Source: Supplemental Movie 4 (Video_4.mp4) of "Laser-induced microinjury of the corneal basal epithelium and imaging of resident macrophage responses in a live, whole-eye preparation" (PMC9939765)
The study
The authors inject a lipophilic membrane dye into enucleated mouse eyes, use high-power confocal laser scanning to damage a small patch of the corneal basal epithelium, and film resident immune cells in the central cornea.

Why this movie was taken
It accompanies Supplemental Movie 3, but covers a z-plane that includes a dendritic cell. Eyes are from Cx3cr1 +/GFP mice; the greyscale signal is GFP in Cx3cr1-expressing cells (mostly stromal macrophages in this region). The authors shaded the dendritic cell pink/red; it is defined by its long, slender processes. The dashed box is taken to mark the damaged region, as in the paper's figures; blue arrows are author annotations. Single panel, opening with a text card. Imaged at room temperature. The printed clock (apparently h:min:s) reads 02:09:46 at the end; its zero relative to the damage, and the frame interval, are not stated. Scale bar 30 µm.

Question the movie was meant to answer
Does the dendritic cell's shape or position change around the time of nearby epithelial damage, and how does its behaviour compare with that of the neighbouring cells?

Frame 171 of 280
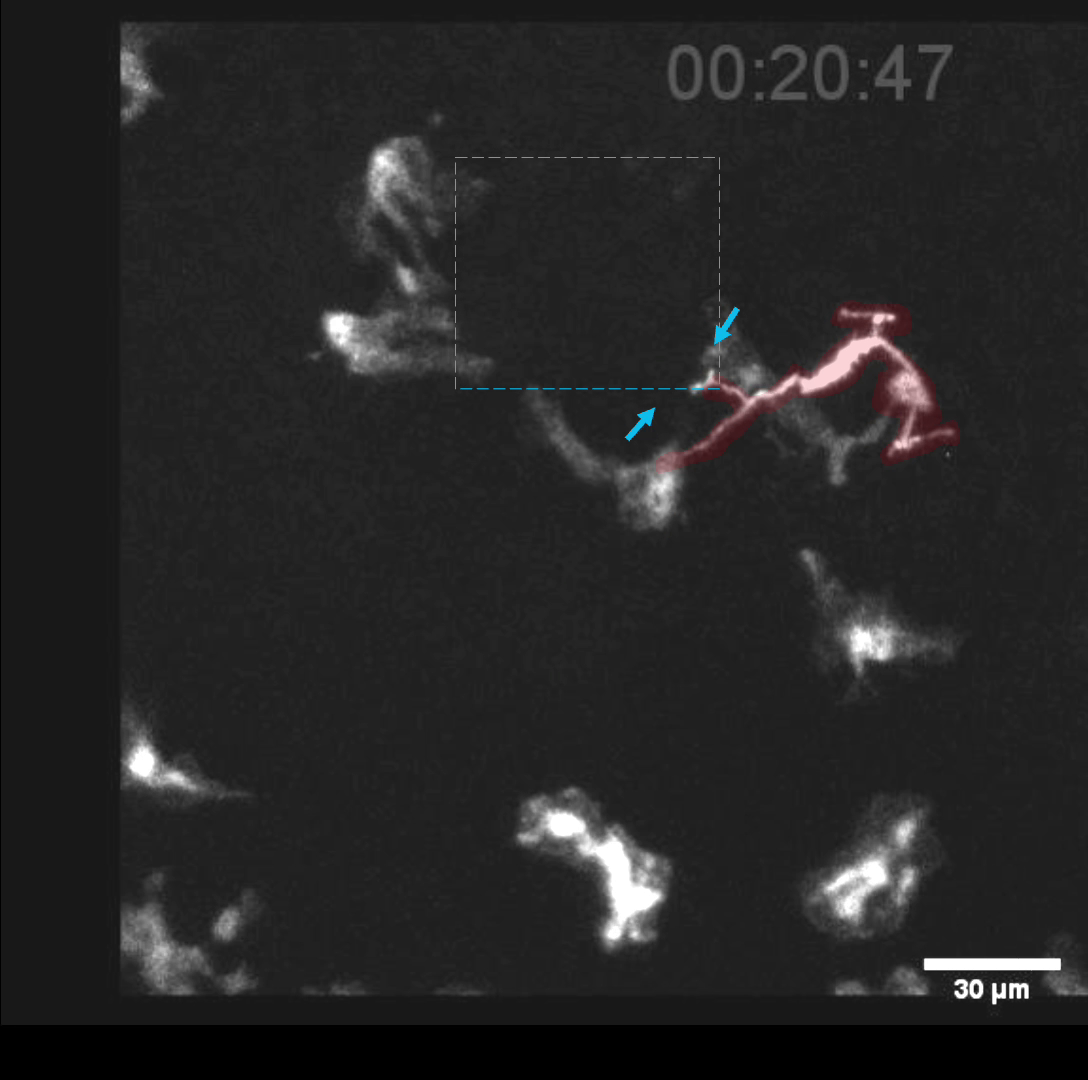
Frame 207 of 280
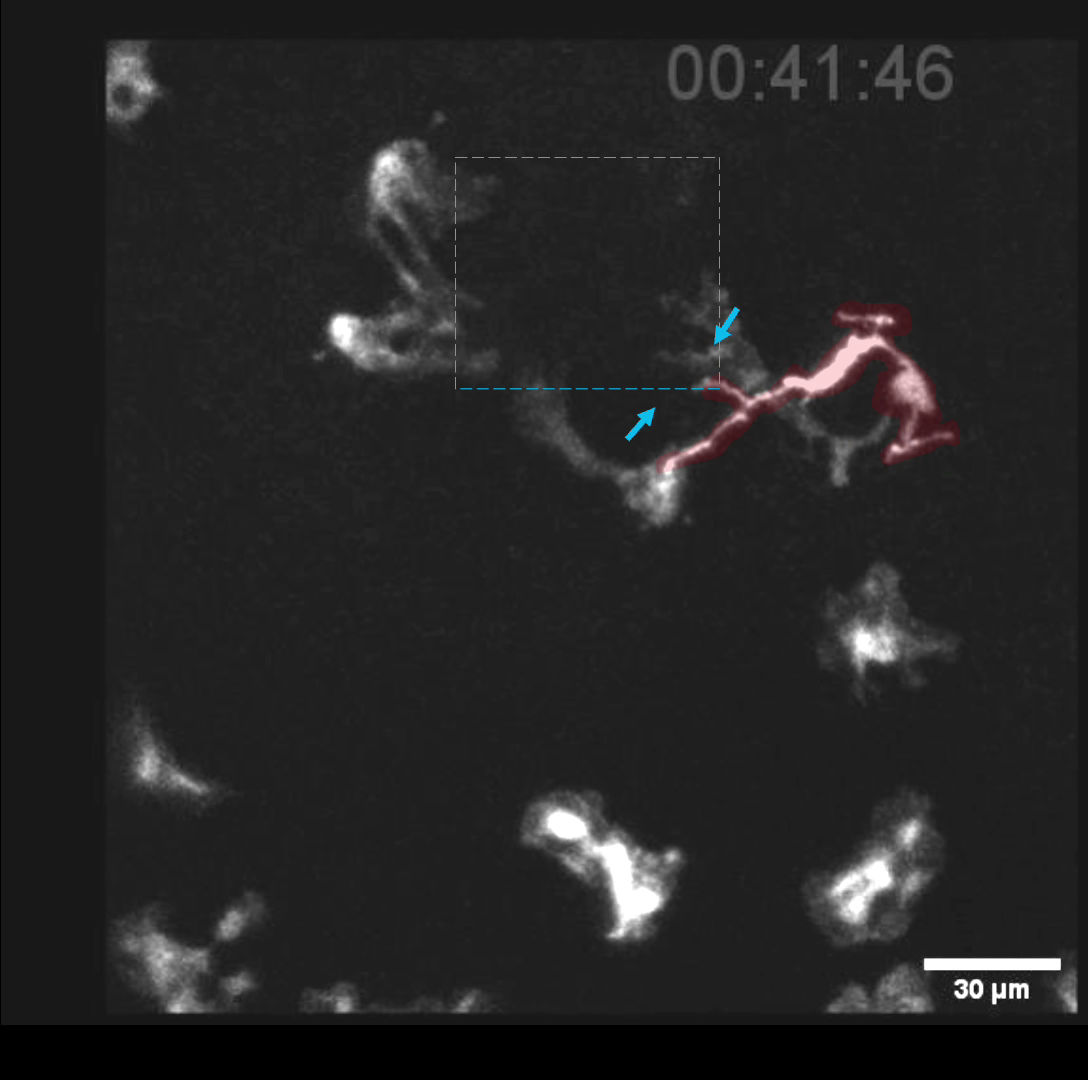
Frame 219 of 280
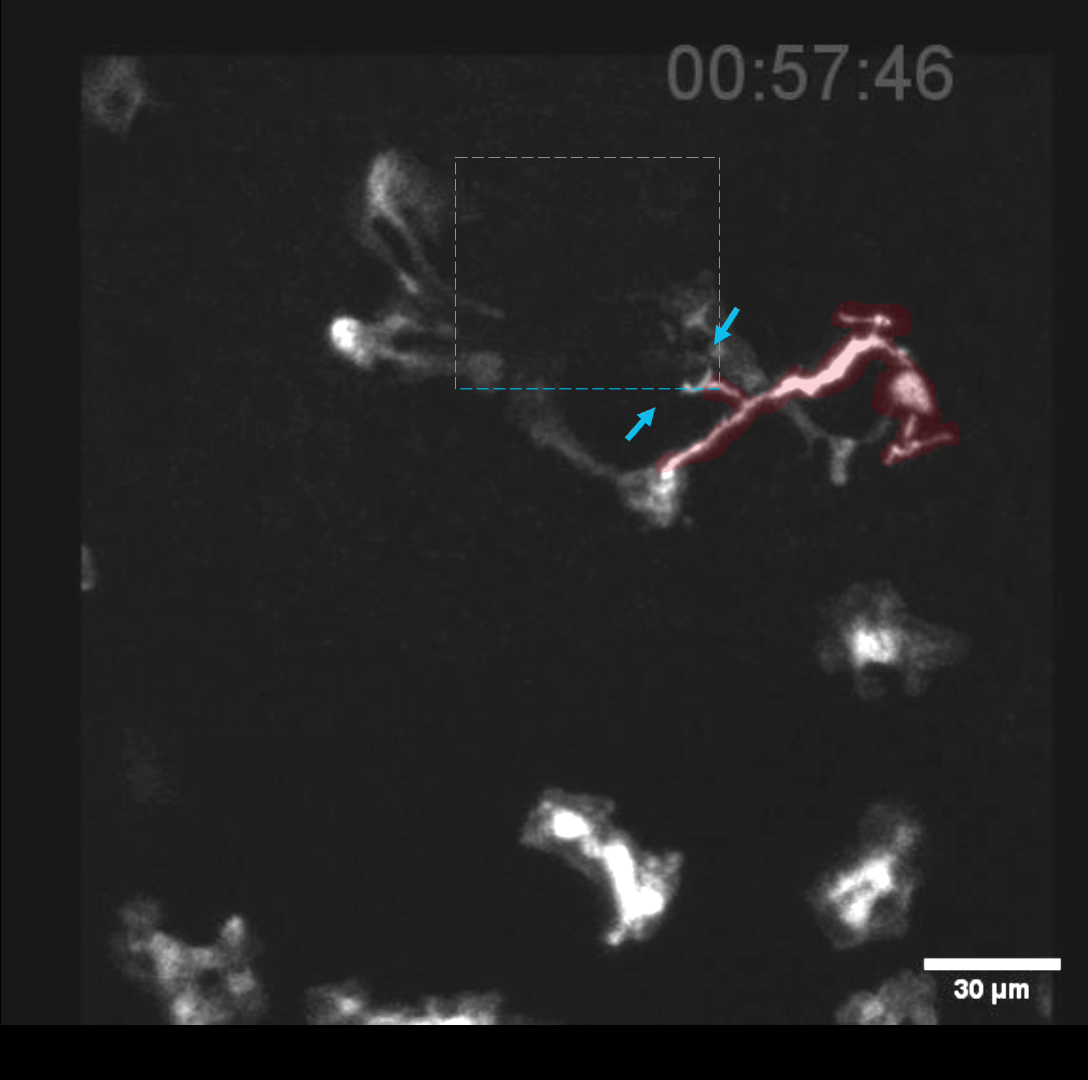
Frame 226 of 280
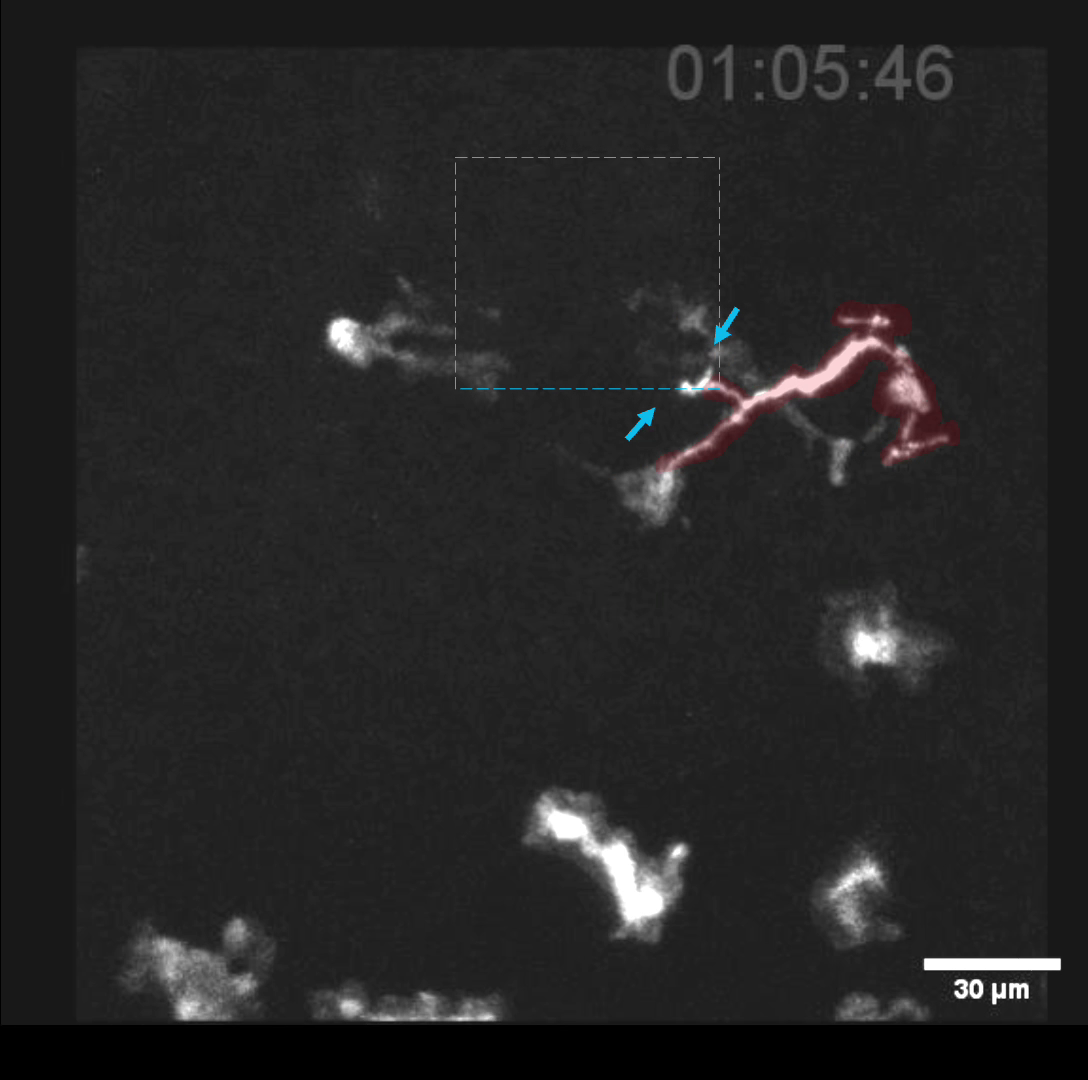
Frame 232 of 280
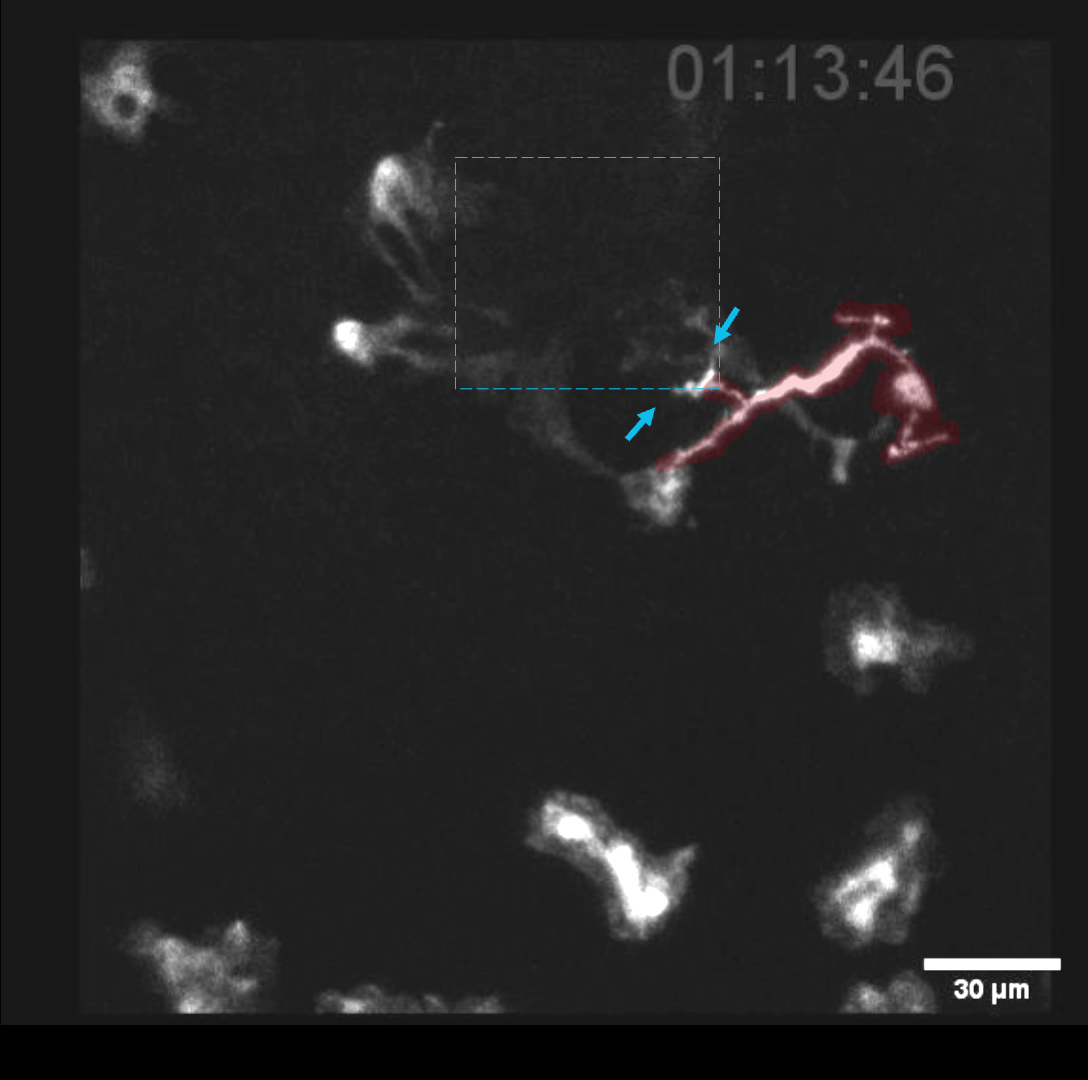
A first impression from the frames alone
Dendritic cell redistributes bulk into an existing branch that bears two prongs, without moving its scaffold. Seen: the side branch forks, dims, forks again by 50-58 min, and its prongs lengthen at different times (inner prong by about 1:21, border prong by about 1:54). The fork thickens while the far end of the body slims, and the long process stays in place. Inference: cytoplasm is relocated within a fixed arbor to feed two tips that take turns growing, a slow reach that does not need locomotion. Notably, the shift in bulk starts near 58 min, well after the first fork at 13-18 min, so tip growth and mass transfer may be separate steps. Focus drift could mimic some slimming and filling.

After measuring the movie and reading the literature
Dendritic cell's bright bulk shifts toward a fork
In the one dendritic cell filmed after a tiny injury to the eye surface, two thin prongs grew and, over two hours, most of the visible brightness shifted about 13 micrometres toward the fork below them while the fork stayed put, though focus change cannot be fully excluded and nothing shows that the injury caused it.

This is one dendritic cell in one eye. No other movie holds a second, filming starts after the damage, and there is no undamaged dendritic cell or full stack. Cause and mechanism are therefore untested.

What is seen is clear. A side branch touching the corner of the damage box forks at 13-21 min, dims by 31-50 min and is forked again by 58 min. The upward prong is longest at 82-90 min and then recedes; the left prong keeps lengthening, along the border and out of the box. Meanwhile the thick bright bulk, which starts well behind the branch, ends at the fork, leaving a thin strand. Its centroid moves about 14 µm along the arm; the rear falls from 61 to 18 µm² and the front gains a similar amount. The fork stays within about 1 µm, also after suppressing the authors' overlay, by a method that recovers an artificial shift. Neighbouring macrophages drift up to 5 µm the opposite way in x.

Several results weaken the reading. In Movie 3's z-range the rear shrinks but its centre moves only 2 µm, so there it thins in place. The round blob and parts of the macrophage dim by 30-80%, and shifts correlate at about -0.5 with brightness changes in four of six neighbouring regions. A slow focus change thus contributes and could explain some of the slimming. It explains the sharp widening at the fork less well, because the shift continues through abrupt focus jumps.

The first reader's separation of steps is only partly right. The front advances early, perhaps exaggerated by a macrophage passing beneath, and rear loss starts at 50-66 min as the prongs brighten again. The thin branch also brightens, peaking at 106 min, so supply of material to the prongs is possible but not shown. Spontaneous movement or the first step of locomotion fit as well.

The paper reports the prongs and calls the morphology maintained. Figure 6B shades the cell uniformly, so its bulk cannot be read; Figure 7 has no dendritic-cell time course. The closest opened work is in zebrafish Langerhans cells, which reach damage with one dendrite, retract others and bring the body along. Corneal dendritic-cell bodies are known to shift 5-11 µm. What is left as new is the arm-relative timing in this single cell.

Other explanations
1. Focus or tilt change. For: blob, macrophage stem and far-foot macrophage dim; Movie 3 rear thins without moving; correlations of about -0.5. Against: dimming occurs on the front side too, yet the dendritic front brightens and widens; progress through focus jumps; rear falls in both z-ranges. 0.22 as main cause.
2. In-plane drift. Fork moves about 1 µm at most and neighbours drift the other way. Below 0.03.
3. Macrophage overlap. It crosses the arm at about 3-25 min and may inflate the early front advance; by 98-130 min it is faint there. 0.05 for the late shift.
4. Spontaneous shuffling unrelated to injury. No baseline or undamaged dendritic cell; not excluded. About 0.45, conditional on a real shift.
5. Onset of ordinary locomotion (body follows process, rear withdraws) rather than a reach that needs none. Not excluded, about 0.4, conditional on a real shift.
6. Real loss of rear volume with independent front growth, rather than transfer. Fits Movie 3; projected areas cannot separate them. About 0.3, conditional.

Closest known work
Nearest opened: PMC12516128 (passages). Zebrafish Langerhans cells after laser damage: in 82.5% of events one long dendrite contacts debris while distal dendrites retract; cell body and centrosome move toward the phagosome. Same: process first, body toward damage. Differs: species, skin, minutes, debris engulfed. Left as new: arm-relative shift over about two hours in a mouse corneal dendritic cell with a fixed fork, in one cell.
PMC9939765 (source, opened): reports the prongs, not the bulk shift.
PMC7227427 (passages): mouse central corneal dendritic-cell displacement 4.59 µm naive, 11.09 µm in dry eye; a ~13 µm shift is thus not unusual in size. No arm-relative tracking.
PMC13418046 (passages): Langerhans cells migrate into skin wounds over days.
PMC12154774: only a methods passage returned, not usable.
PMC12307229 (abstract opening only): nucleus position and central actin in migrating leukocytes.
Source ref 21 (lateral movement of corneal dendritic cells after thermal injury) was not found; known only through the source's text.

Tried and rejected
Static overlay: area constant at about 14,200 px. Because the overlay could bias landmark matching to zero, matching was repeated with low grey levels clipped and checked on an artificial shift; fork result held.
Earlier claim that bulk does not fill the side branch: withdrawn, the branch brightens transiently.
Movie 3 as full confirmation: rejected, rear thins but hardly moves.
Focus-index correlations: bottomMid -0.53, midR -0.52, blob -0.47, stem -0.53, upper-left -0.04, bottomR +0.27; not decisive and partly against.
Side-branch ridge position: one failed value at 5 min (no signal), otherwise 4.3-6.1 µm.
Macrophages in Movies 1 and 5 (centroid shifts up to about 4 µm) are weak controls: another cell type, shorter Movie 1, falling signal in Movie 5. Movie 2 lasts about 9 min.
GFP conservation: cannot be run, display saturated and projected.

